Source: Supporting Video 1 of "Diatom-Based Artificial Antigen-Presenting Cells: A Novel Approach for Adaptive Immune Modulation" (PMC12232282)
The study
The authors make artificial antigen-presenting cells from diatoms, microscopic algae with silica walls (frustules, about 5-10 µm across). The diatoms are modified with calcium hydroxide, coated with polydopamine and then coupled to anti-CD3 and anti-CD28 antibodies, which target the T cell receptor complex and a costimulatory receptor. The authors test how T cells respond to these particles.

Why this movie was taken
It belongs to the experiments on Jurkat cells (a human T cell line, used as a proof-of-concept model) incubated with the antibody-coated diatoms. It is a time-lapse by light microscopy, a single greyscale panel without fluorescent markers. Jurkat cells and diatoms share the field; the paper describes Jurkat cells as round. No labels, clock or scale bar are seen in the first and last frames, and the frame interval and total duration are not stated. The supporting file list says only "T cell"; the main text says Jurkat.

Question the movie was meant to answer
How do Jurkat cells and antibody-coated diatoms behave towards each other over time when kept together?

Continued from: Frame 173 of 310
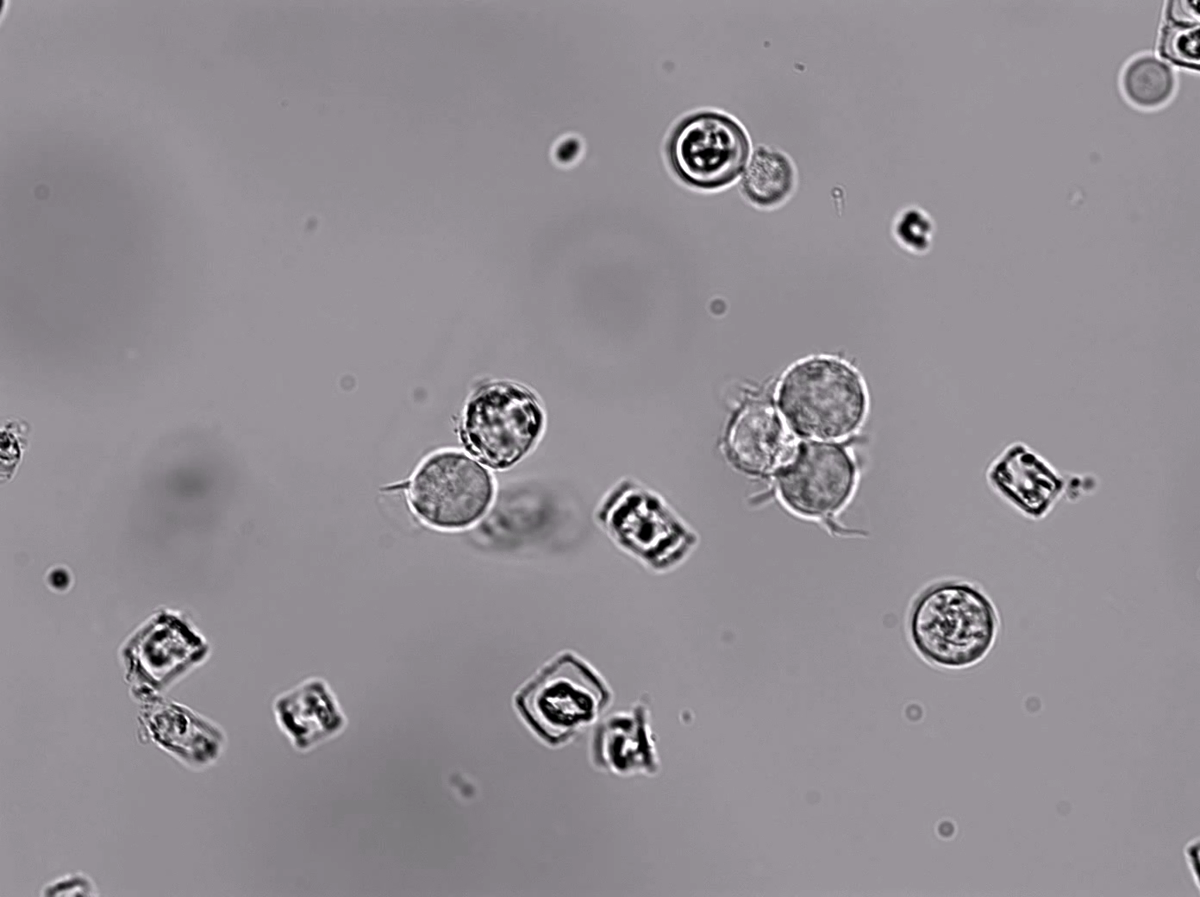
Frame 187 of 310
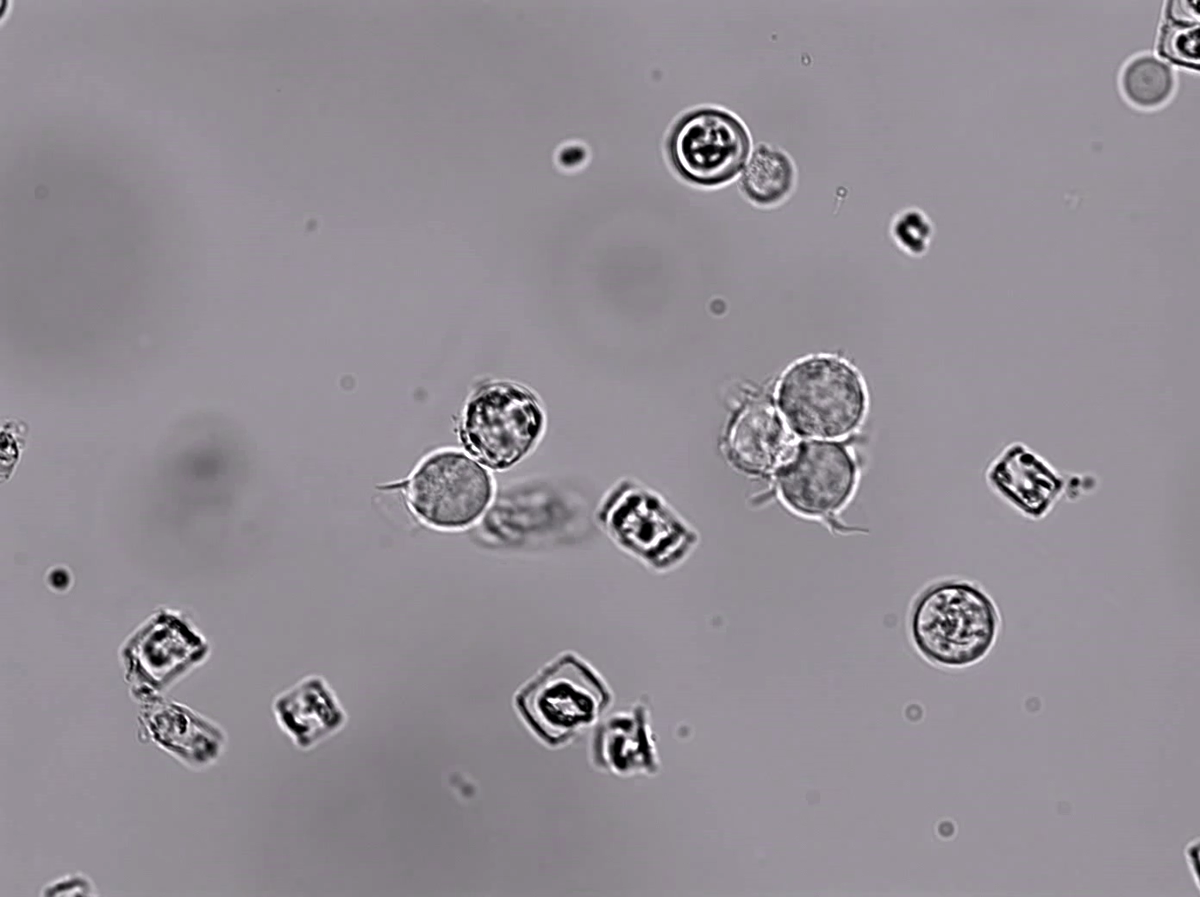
The drifting body beside the pair is settling next to the Jurkat cell. It becomes more sharply defined, with an elongated outline and dark, patchy contents, so it may be a diatom nearing the focal plane. It moves sideways by only about a tenth of a cell diameter, toward the neighbouring box-shaped diatom, while a blurred body on the other side of the pair travels several times as far. That contrast suggests it has sunk into slower medium near the surface. Because it still lies at a different depth, its apparent overlap with the cell is not evidence of membrane contact, and its arrival does not test antibody binding.

The Jurkat cell stays spherical, with the same narrow junction to its fringed partner. Its fine protrusion continues its slow outward reach, too little over this interval to separate actin-driven growth from a slight roll of the cell. The three-cell cluster and its long protrusion are essentially unchanged, so no activation-like spreading has appeared.

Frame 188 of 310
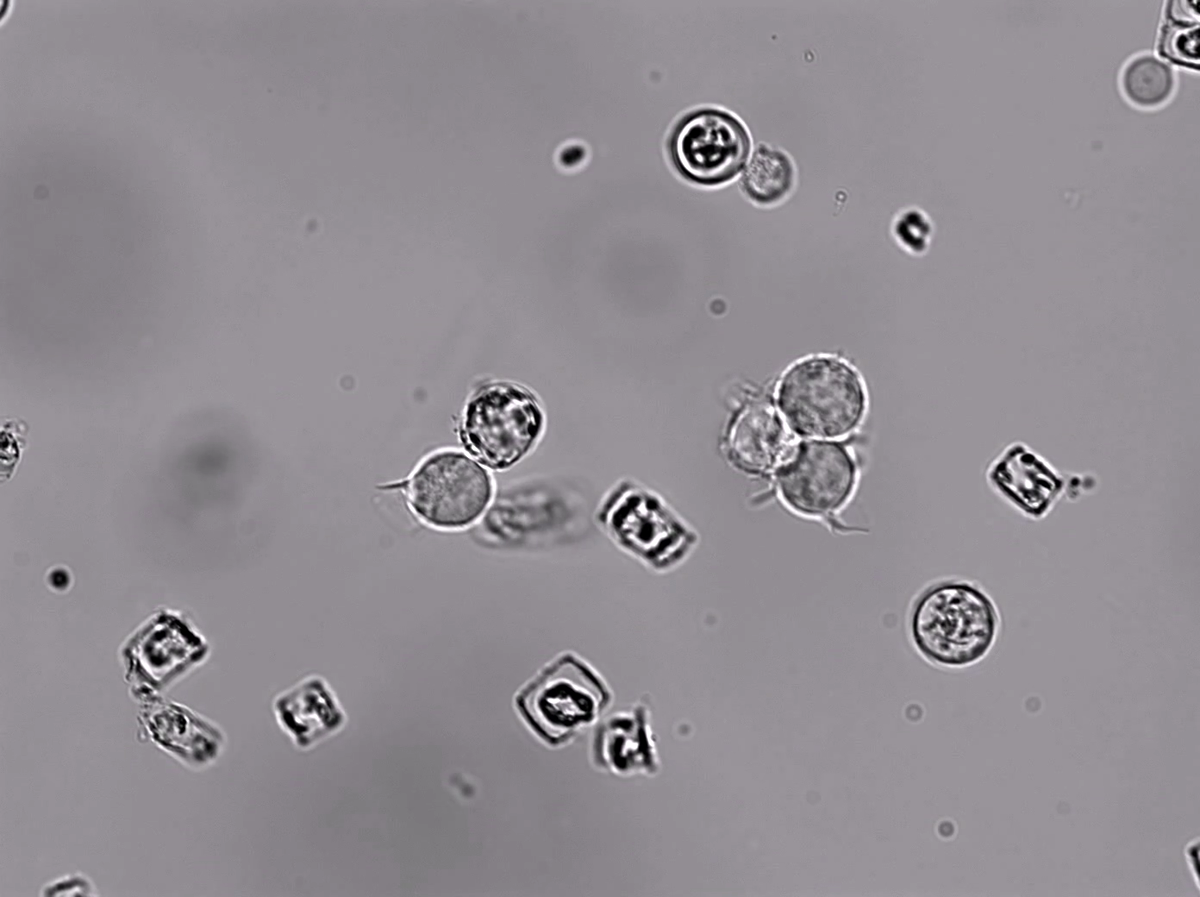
The Jurkat cells did not visibly change over this single frame step. The paired cell stays spherical with the same narrow junction to its fringed partner, its fine protrusion holds its length and angle, and the three-cell cluster keeps its arrangement. Any actin remodelling at these contacts is therefore too slow or too small to see between neighbouring frames, and receptor signalling without a shape change would be invisible here.

The contrast is the small pale rod above the cluster, which goes from elongated to compact while staying almost in place. It has probably tipped toward the viewing axis, as rotational Brownian motion would allow for so small a free body. The blurred body beside the pair has barely advanced and still lies at another depth, so it has neither attached to the Jurkat cell nor offered a new test of antibody binding.

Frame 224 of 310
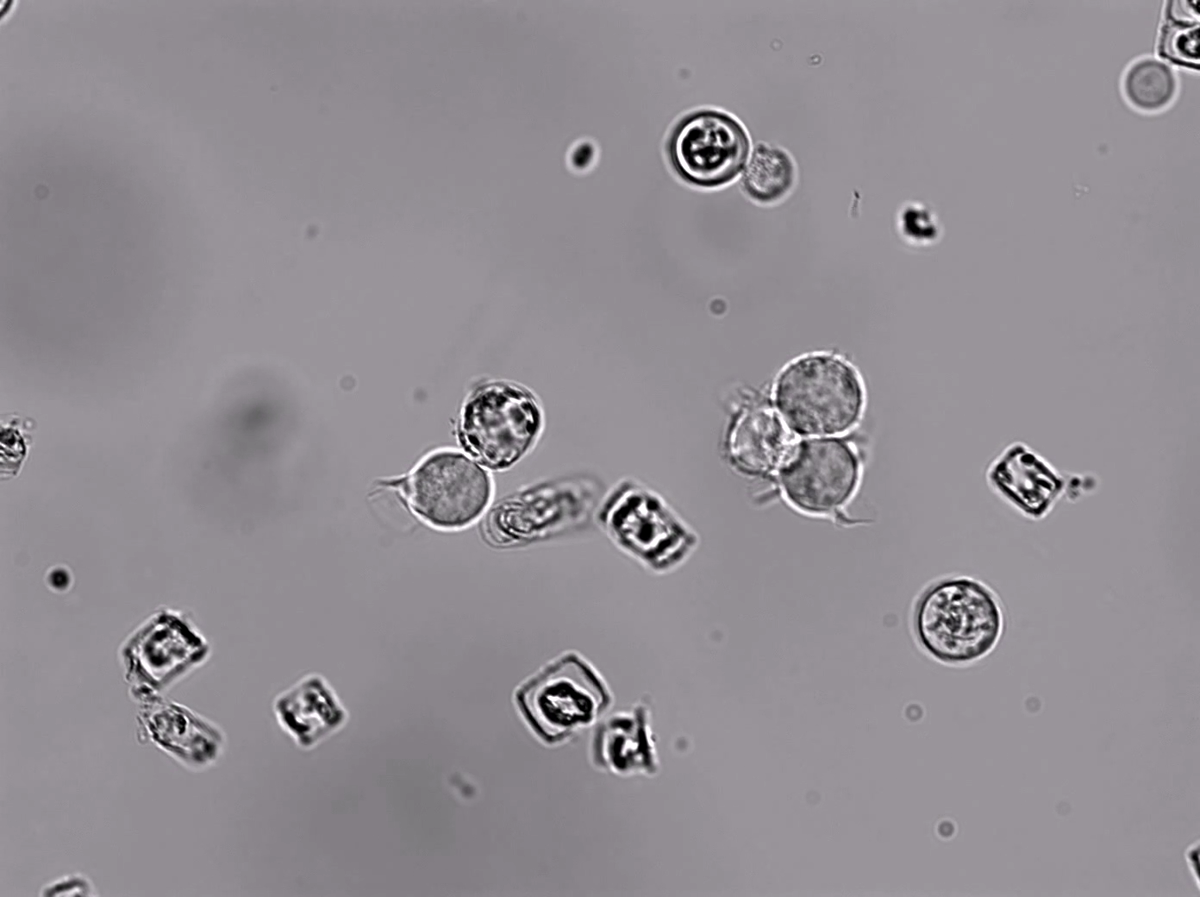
The elongated body beside the paired Jurkat cell continues to settle. It advances only slightly while another blurred body travels most of a cell diameter, as expected if it is sinking into slower medium near the surface. Its end nearest the Jurkat cell sharpens first, showing a clear rim around dark, coiled contents, while the far end stays blurred. It is therefore probably a diatom coming down at a tilt, near end lowest. It now lies very close to the cell, but neither body deforms at their common border, so binding is not shown.

On the cell's free side, the single protrusion gradually opens into a forked, wedge-like process with a clearer loop beside it, and the process now reaches more than half a cell diameter beyond the round cell body. The cell outline is therefore becoming drop-shaped on that side. Actin could be extending a membrane fold there, though a small roll of the cell could expose one already present. Either way, the change lies away from both neighbours, and the junction with the fringed partner stays narrow. The three-cell cluster remains joined, while its long protrusion swings slightly farther with the drift.

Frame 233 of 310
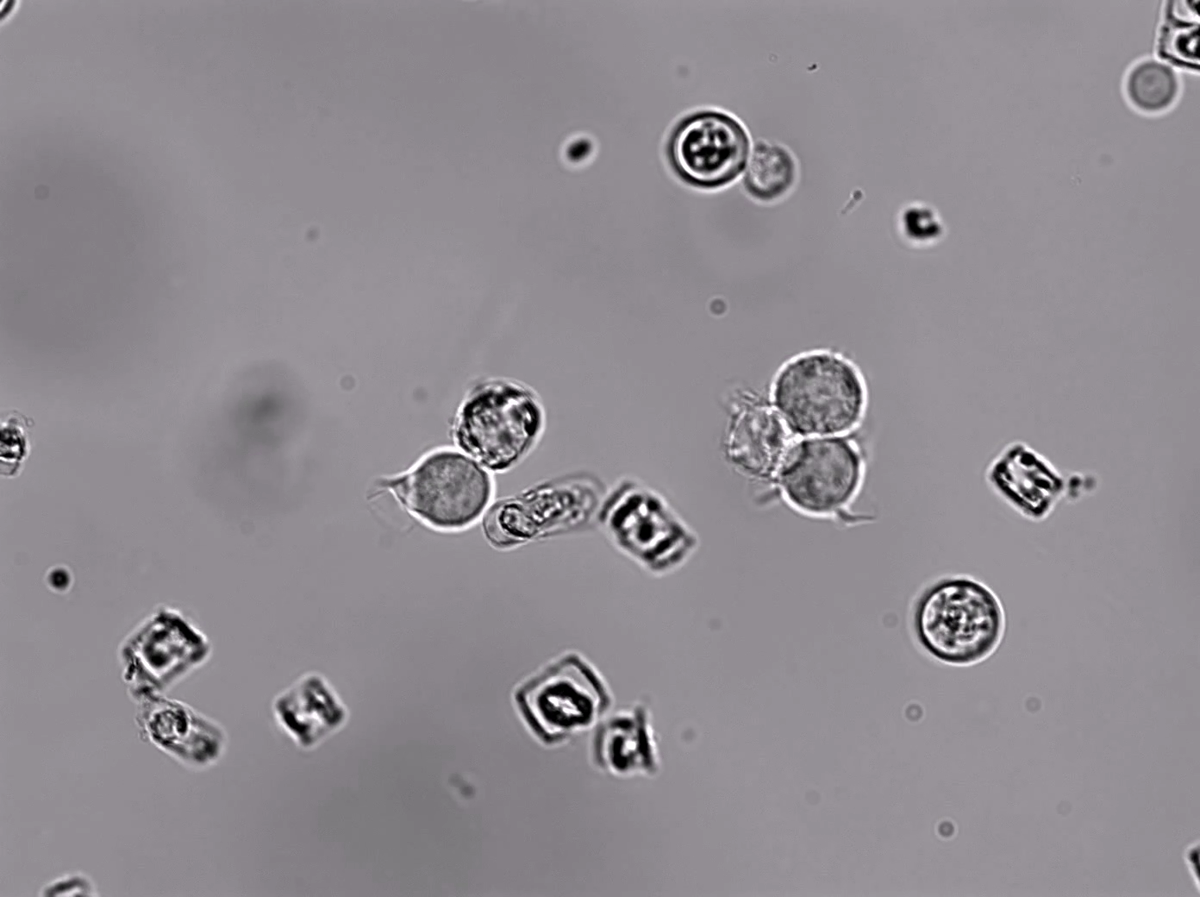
The tilted diatom beside the paired Jurkat cell holds its place and probably continues to settle. Its near end is crisp, with dark contents gathered toward the Jurkat side, and an elongated, thin-walled outline can be followed farther toward the far end, which nevertheless stays soft. It hardly travels sideways. The focal plane is moving during these frames, since settled frustules all over the field blur together, so part of the new definition is optical. Its near end lies at or very close to the cell margin, yet the Jurkat cell does not flatten or reach toward it, so if anti-CD3 has engaged receptors there, no shape response has followed.

The fringed partner's dark contents look redistributed toward one side, and a pale rim shows more clearly, but this coincides with the same focus shift and is not evidence of rolling or of a membrane draped over a frustule. The Jurkat junction stays narrow throughout. The forked process on the cell's free side and the three-cell cluster show little net change.

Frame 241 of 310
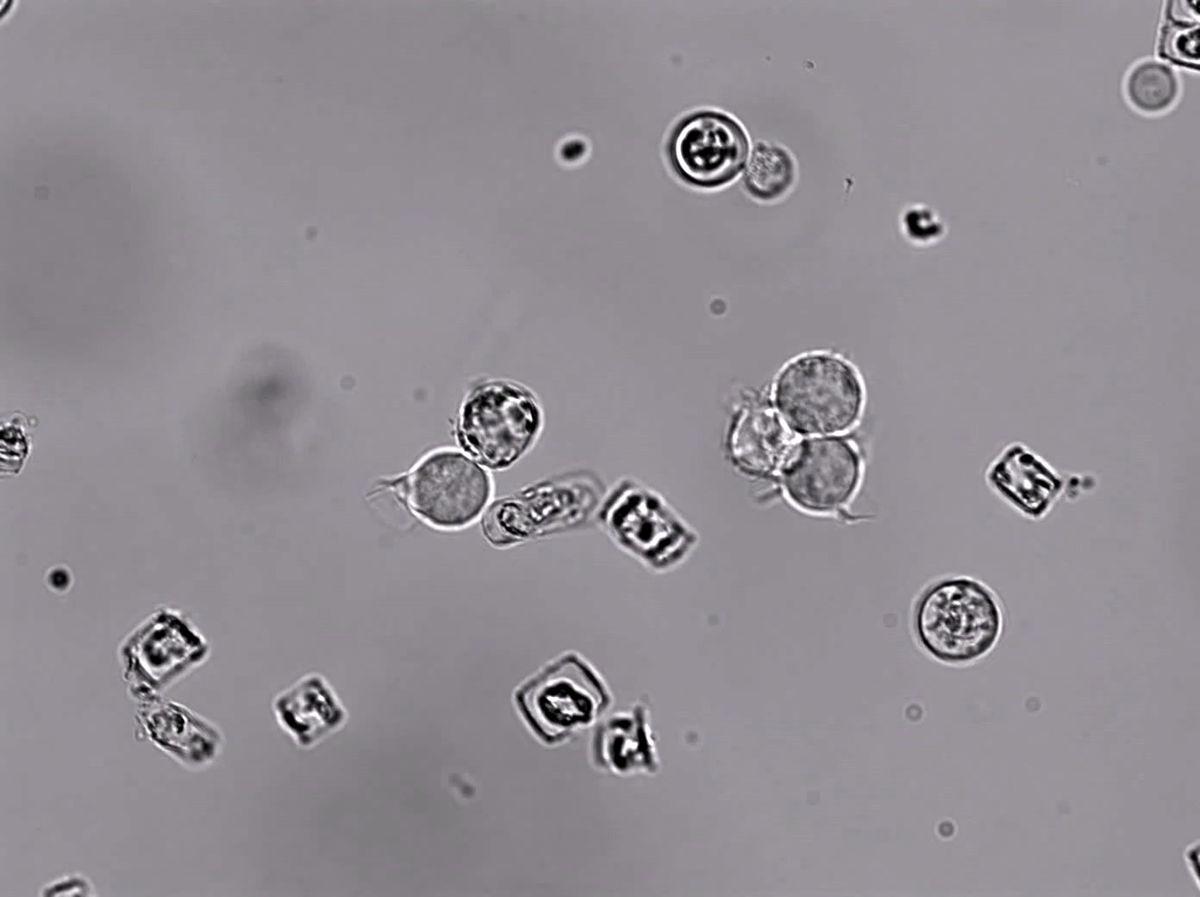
The Jurkat cells hold their contacts without a detectable shape response at either neighbour, even with the settling diatom lying against or very close to one of them. That cell's body stays round, with a narrow junction to the fringed partner and no flattening toward the new arrival, while its forked process stays on the free side. The elongated diatom hardly moves sideways, but its far end is still soft while its near end is sharp, so it remains tilted and its descent is not finished. Whether antibodies now link it to the cell is unknown.

In the cluster, the paler cell appears to gain a smoother, rounder margin, and the fringed partner's contents look more patchy. Settled diatoms across the field sharpen at the same time, so returning focus explains these differences better than simultaneous cortical remodelling. The small pale rod continues to turn close to the same spot, consistent with Brownian motion.

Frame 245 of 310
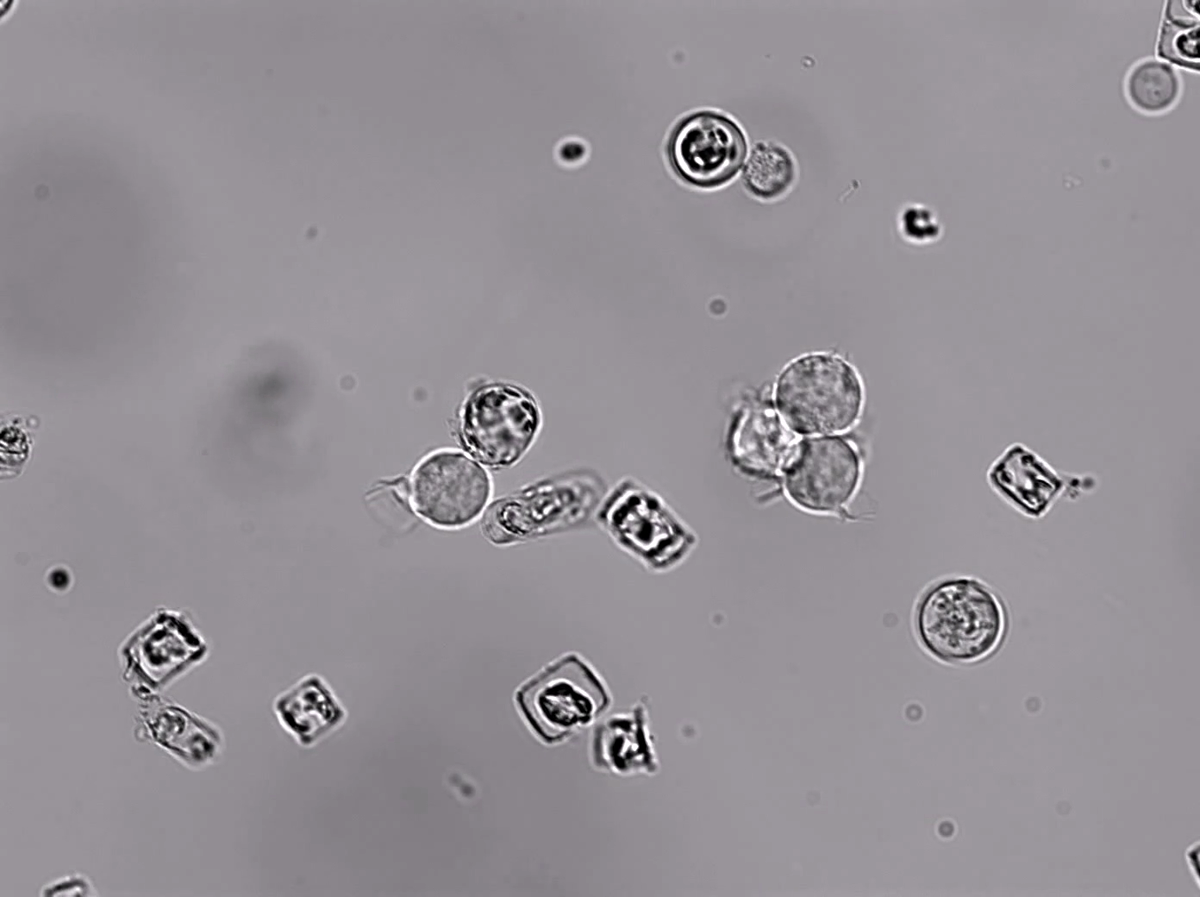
The Jurkat cells did not visibly change over these four frames. The paired cell's body stays round between the fringed partner and the tilted diatom, with no flattening toward either, and its forked process keeps its length and spread on the free side. The three-cell cluster also holds its arrangement. Any receptor signalling under way is therefore not reshaping the cells visibly on this timescale.

The blurred bodies at other depths barely move here, but at their usual pace they would cover only a small fraction of a cell diameter in four frames. The interval is too short to show that the medium has stopped, or to test how strongly antibodies hold the contacts.

Settled frustules sharpen as the focal plane moves toward them, while the far end of the elongated diatom stays softer than the end beside the Jurkat cell. That places its far end higher, so the frustule is still tilted, perhaps with that end held up against the neighbouring box-shaped diatom.

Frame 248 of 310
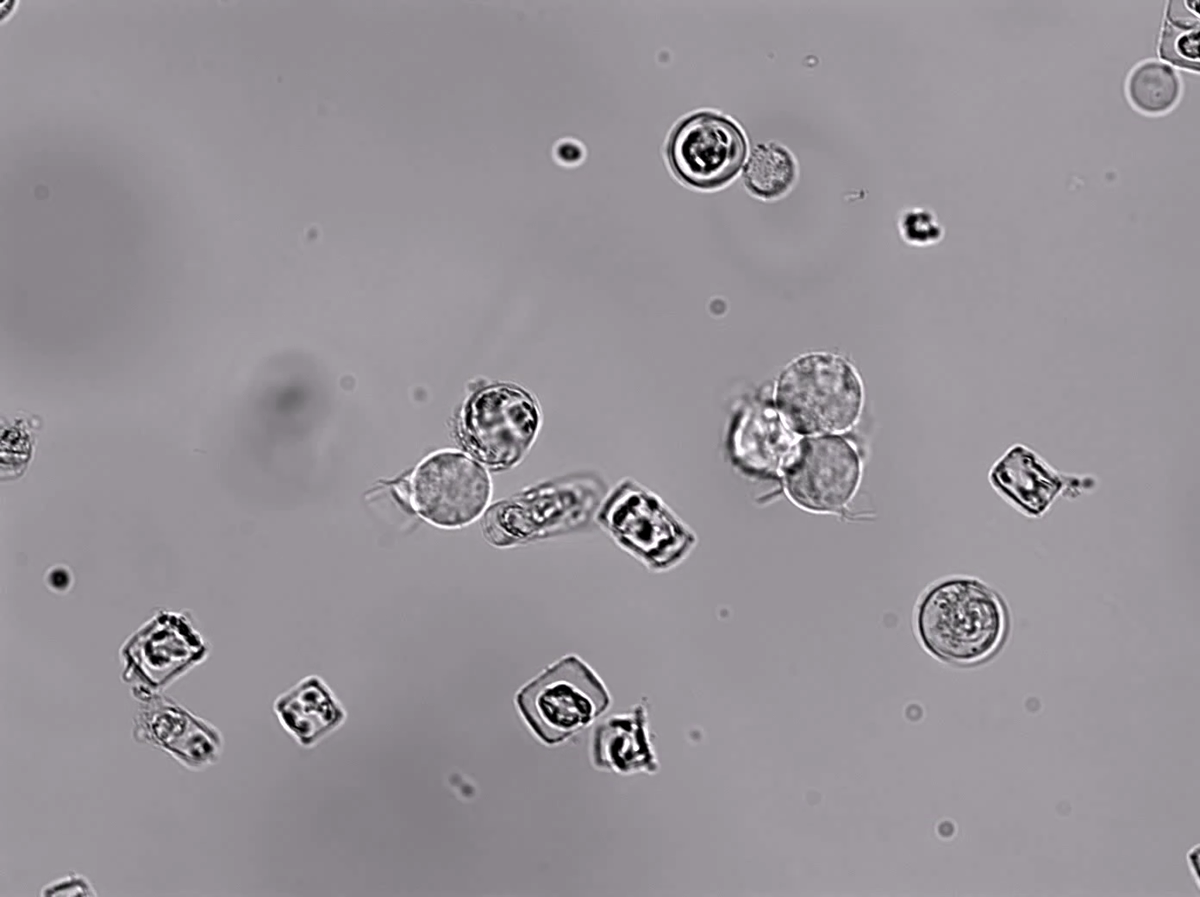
The Jurkat cells did not visibly change over these three frames. The paired cell's body remains round between the fringed partner and the tilted diatom, flattening toward neither, and its forked process keeps its spread on the free side. The three-cell cluster and the lower cell's long protrusion also hold their arrangement, so any receptor signalling at these contacts is still not reshaping the cells on this timescale.

The paler cluster cell shows stronger contrast and the fringed partner's beads and inner patches look crisper, but settled frustules everywhere sharpen too, so the focal plane has moved and the cells need not have remodelled. A blurred body on the side of the forked process appears to hop in the last step, which is no reliable sign of flow in so faint an image while the picture is refreshing. The persistence of the contacts remains a poor test of antibody binding. The small pale rod near the cluster turns again, as Brownian motion would allow, and no new T cell–diatom contact forms.

